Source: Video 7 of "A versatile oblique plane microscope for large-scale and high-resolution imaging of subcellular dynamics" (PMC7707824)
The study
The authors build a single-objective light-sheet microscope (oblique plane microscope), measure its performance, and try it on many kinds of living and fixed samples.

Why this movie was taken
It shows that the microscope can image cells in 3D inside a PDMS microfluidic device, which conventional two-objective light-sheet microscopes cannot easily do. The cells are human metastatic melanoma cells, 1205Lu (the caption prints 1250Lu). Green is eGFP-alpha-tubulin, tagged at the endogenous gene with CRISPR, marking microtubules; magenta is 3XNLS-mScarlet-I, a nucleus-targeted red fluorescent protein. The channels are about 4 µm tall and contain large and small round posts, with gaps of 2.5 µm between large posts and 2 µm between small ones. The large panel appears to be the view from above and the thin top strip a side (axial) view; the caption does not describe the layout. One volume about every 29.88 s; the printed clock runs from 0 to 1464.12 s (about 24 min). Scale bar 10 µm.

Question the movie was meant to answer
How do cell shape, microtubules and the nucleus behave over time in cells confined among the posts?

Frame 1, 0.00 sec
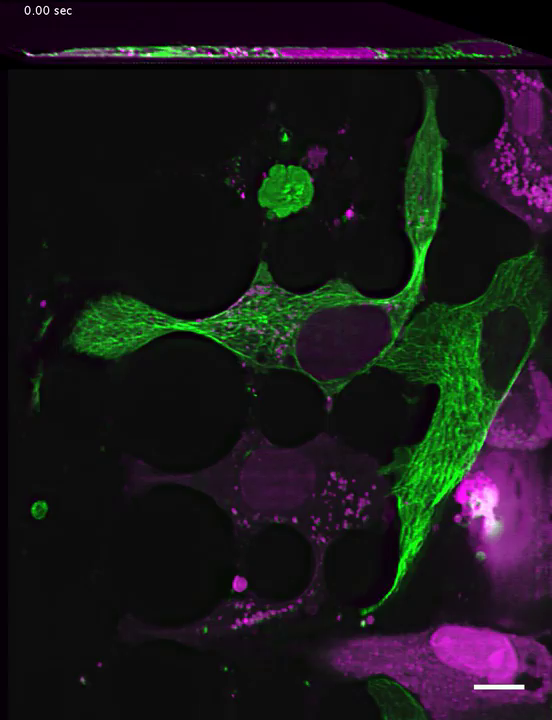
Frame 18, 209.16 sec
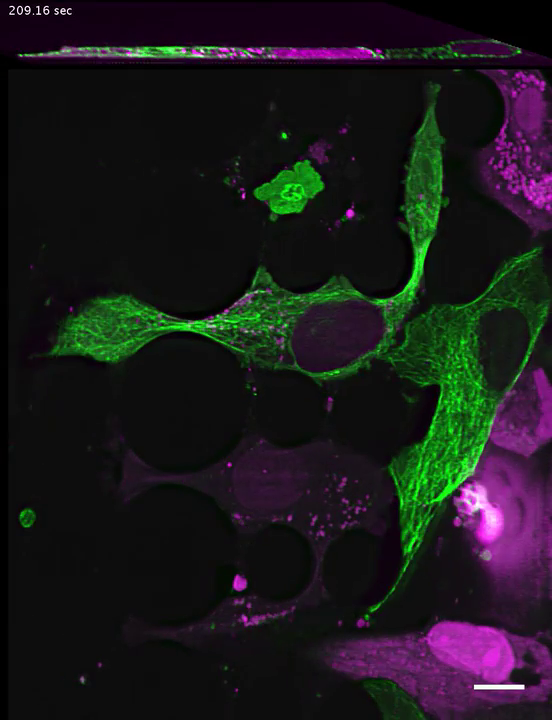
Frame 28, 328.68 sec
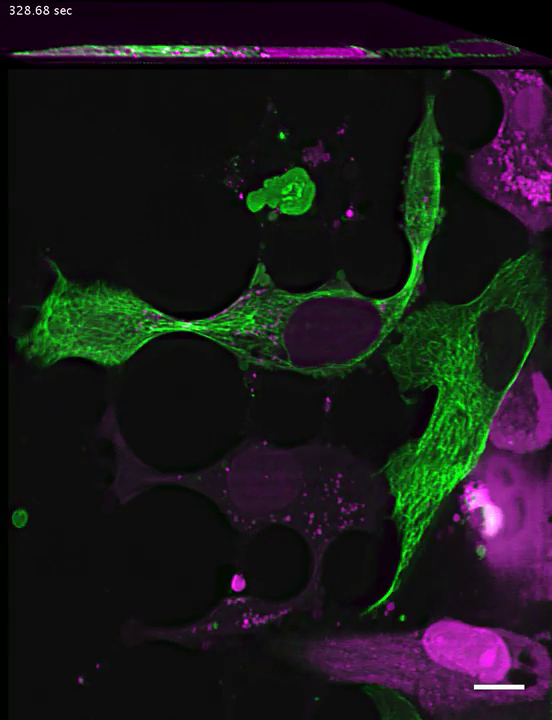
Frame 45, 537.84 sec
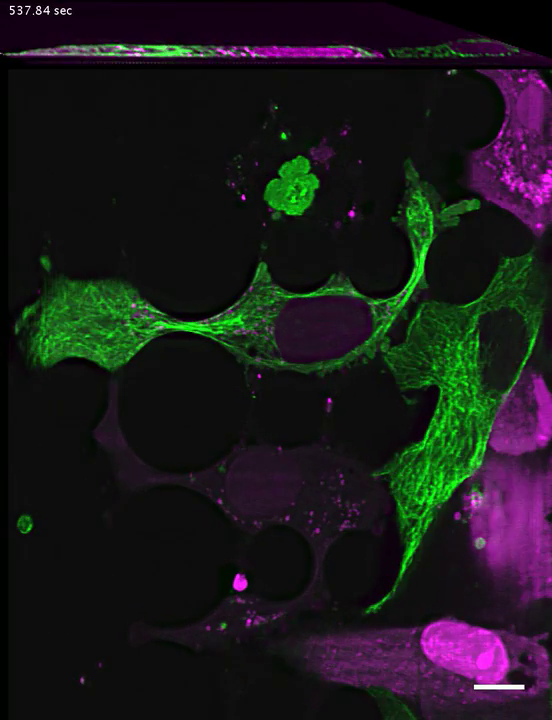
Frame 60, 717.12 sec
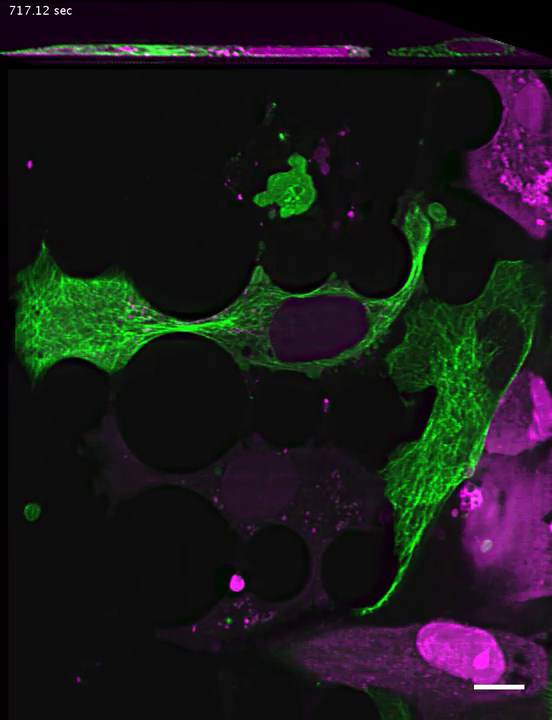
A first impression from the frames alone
MScarlet-channel puncta begin crossing the neck before the rear retracts fast, favouring transport over squeezing. Seen: puncta that start between nucleus and neck file along the bundle and collect at the fan base from about 200-480 s. Fast rear retraction starts only after about 420 s, and the nucleus moves little. Inference: if contraction of the rear drove cytoplasm and organelles forward, the main transfer should follow the collapse; here much of it comes before. That points to microtubule-based transport or to flow driven by the advancing front. Their later spread in the fan, without obvious mass return, would suggest a directional bias. The identity of the puncta is unknown.

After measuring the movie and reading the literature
Organelles cross narrow cell neck as front grows
In one melanoma cell wedged between posts, small bright bodies (probably organelles) accumulate beyond the narrow neck before the tail snaps back, and behind the neck they move in step with the nucleus and cytoskeleton, which looks more like contents carried forward together than delivery one by one, though neither was tested.

This is one cell in one movie, and the mechanism is untested: inert tracers, motor or myosin inhibition and faster imaging are needed and cannot be done here.

A melanoma cell is stretched through a narrow neck between two posts, nucleus behind, growing fan in front. The first reader saw small bodies in the mScarlet channel crossing before the rear arm retracts fast, and took this to favour transport, or front-driven flow, over squeezing.

The order of events holds. Over 50 volumes, fan-side puncta rise from 3 to 14 by about 418 s and 19 by about 600 s, so 53-69% of the net gain, depending on the boundary, precedes fast retraction, which peaks at 72 nm/s at 358-507 s. This rests on counts and kymograph streaks: only 1 of 90 tracks crosses the neck unbroken, and it does so later. Of tracks starting before 418 s, 37 of 40 go forward and none back.

Two parts of the argument fail. The nucleus advances about 5 µm, fastest in the same minutes. And the body loses about 14% of its area before the arm collapses, so slow squeezing is not excluded.

Behind the neck, puncta, microtubule texture and nucleus move at similar speeds that change together over 12 windows (r=0.88 and 0.72). Puncta speed up from about 13 to 39 nm/s as the cell narrows, and neck speed follows fan growth and nucleus speed rather than arm-tip speed. I read this as contents carried forward together, at about 0.6.

Several measurements go against pure flow. The growth correlation is not significant in separate windows (0.66, p=0.16). Speed times width is not constant. Puncta usually lag the estimated flow, outpace neck microtubule texture in most windows, and keep creeping forward at 5-6 nm/s while the fan shrinks. A motor or binding contribution remains possible; 30 s sampling would hide short runs. Front pull and body push cannot be told apart by timing.

The passages found in the paper describe shape, microtubules and nuclear compression, not the puncta, although Figure 5A shows them. The nearest work I opened shows bulk carriage of organelles and inert particles through Drosophila ring canals; flow in push-pull and rear-squeezing migration has been modelled. What is left as new is a timed example in one confined tumour cell. A useful next test is inert tracers of similar size imaged at 1 s beside the puncta, with and without motor or myosin inhibition.

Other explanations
1. Push by slow body contraction instead of front pull (a version of collective displacement): about 0.25, within the 0.6. For: before arm collapse the body mask shrinks 629 to 542 µm2, its lower edge rises y 394 to 371 and rear edges bleb. Against: punctum speed relates weakly to body-area loss (0.60; 0.29 given time). The decisive test, myosin II inhibition, cannot be run.

2. Individual motor-driven transport as main cause: about 0.25. For: 37 of 40 early tracks forward, no reversal as the fan shrinks, slip past neck microtubules. Against: co-motion with nucleus and network, speed changing with width, smooth streaks, accumulation at the fan base though microtubules continue. 30 s sampling hides short runs. Motor or inert-tracer tests cannot be run.

3. Collapse of the rear arm as main driver: about 0.05. 53-69% of net transfer and most fan growth (204 to 382 of a 436 µm2 peak) come before fast retraction. Correlation with arm-tip speed is 0.35.

4. Artefact (drift, repeats, focus, bleaching): about 0.05. Drift under 1 nm/s, repeats removed; focus drift could change counts but not make parallel streaks.

5. Remainder, about 0.05: unlisted or mixed causes. Green bleed-through rejected: red and blue channels show the same discrete puncta.

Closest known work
Nearest: PMC8896832 (opened). Drosophila nurse cell to oocyte: microtubules and organelles move together through ring canals (~140 nm/s), dragging inert GEM particles by bulk advection. Same: bulk passage of organelles through a narrow opening. Differs: tissue, intercellular canals, dynein shown by perturbation. Left as new: one migrating tumour cell, punctum transfer timed against front growth and tail retraction.
PMC7480866 (opened): simulations of push-pull and rear-squeezing migration with cytoplasmic flow. Same: the competing drivers. Differs: model, no organelle timing in the passages read.
PMC6015082 (opened): MT1-MMP endosomes ahead of the nucleus in confined tumour cells, needing nesprin-2 and Lis1. Same: organelles ahead of a constricted nucleus. Differs: centrosome-linked positioning.
PMC7265309 (abstract only): microtubules and protrusion retraction in dendritic cells; no organelle transfer.
PMC10425843 (abstract only): kinesin-1-dependent outward organelle positioning; no neck passage.

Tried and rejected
Full-window matching of neck microtubules was dominated by the static post outline and aligned bundle; a mean-subtracted kymograph was used. Frame-to-frame linking (5 px limit) lost puncta in the neck: 1 of 90 tracks crosses unbroken. Fan-base speeds (x 125-145) and many lag-2 estimates were unstable and not relied on. Volume balance is rough: fan gain exceeded measured losses behind the neck. Punctum identity (lysosome, autofluorescence, mScarlet aggregate) cannot be settled.

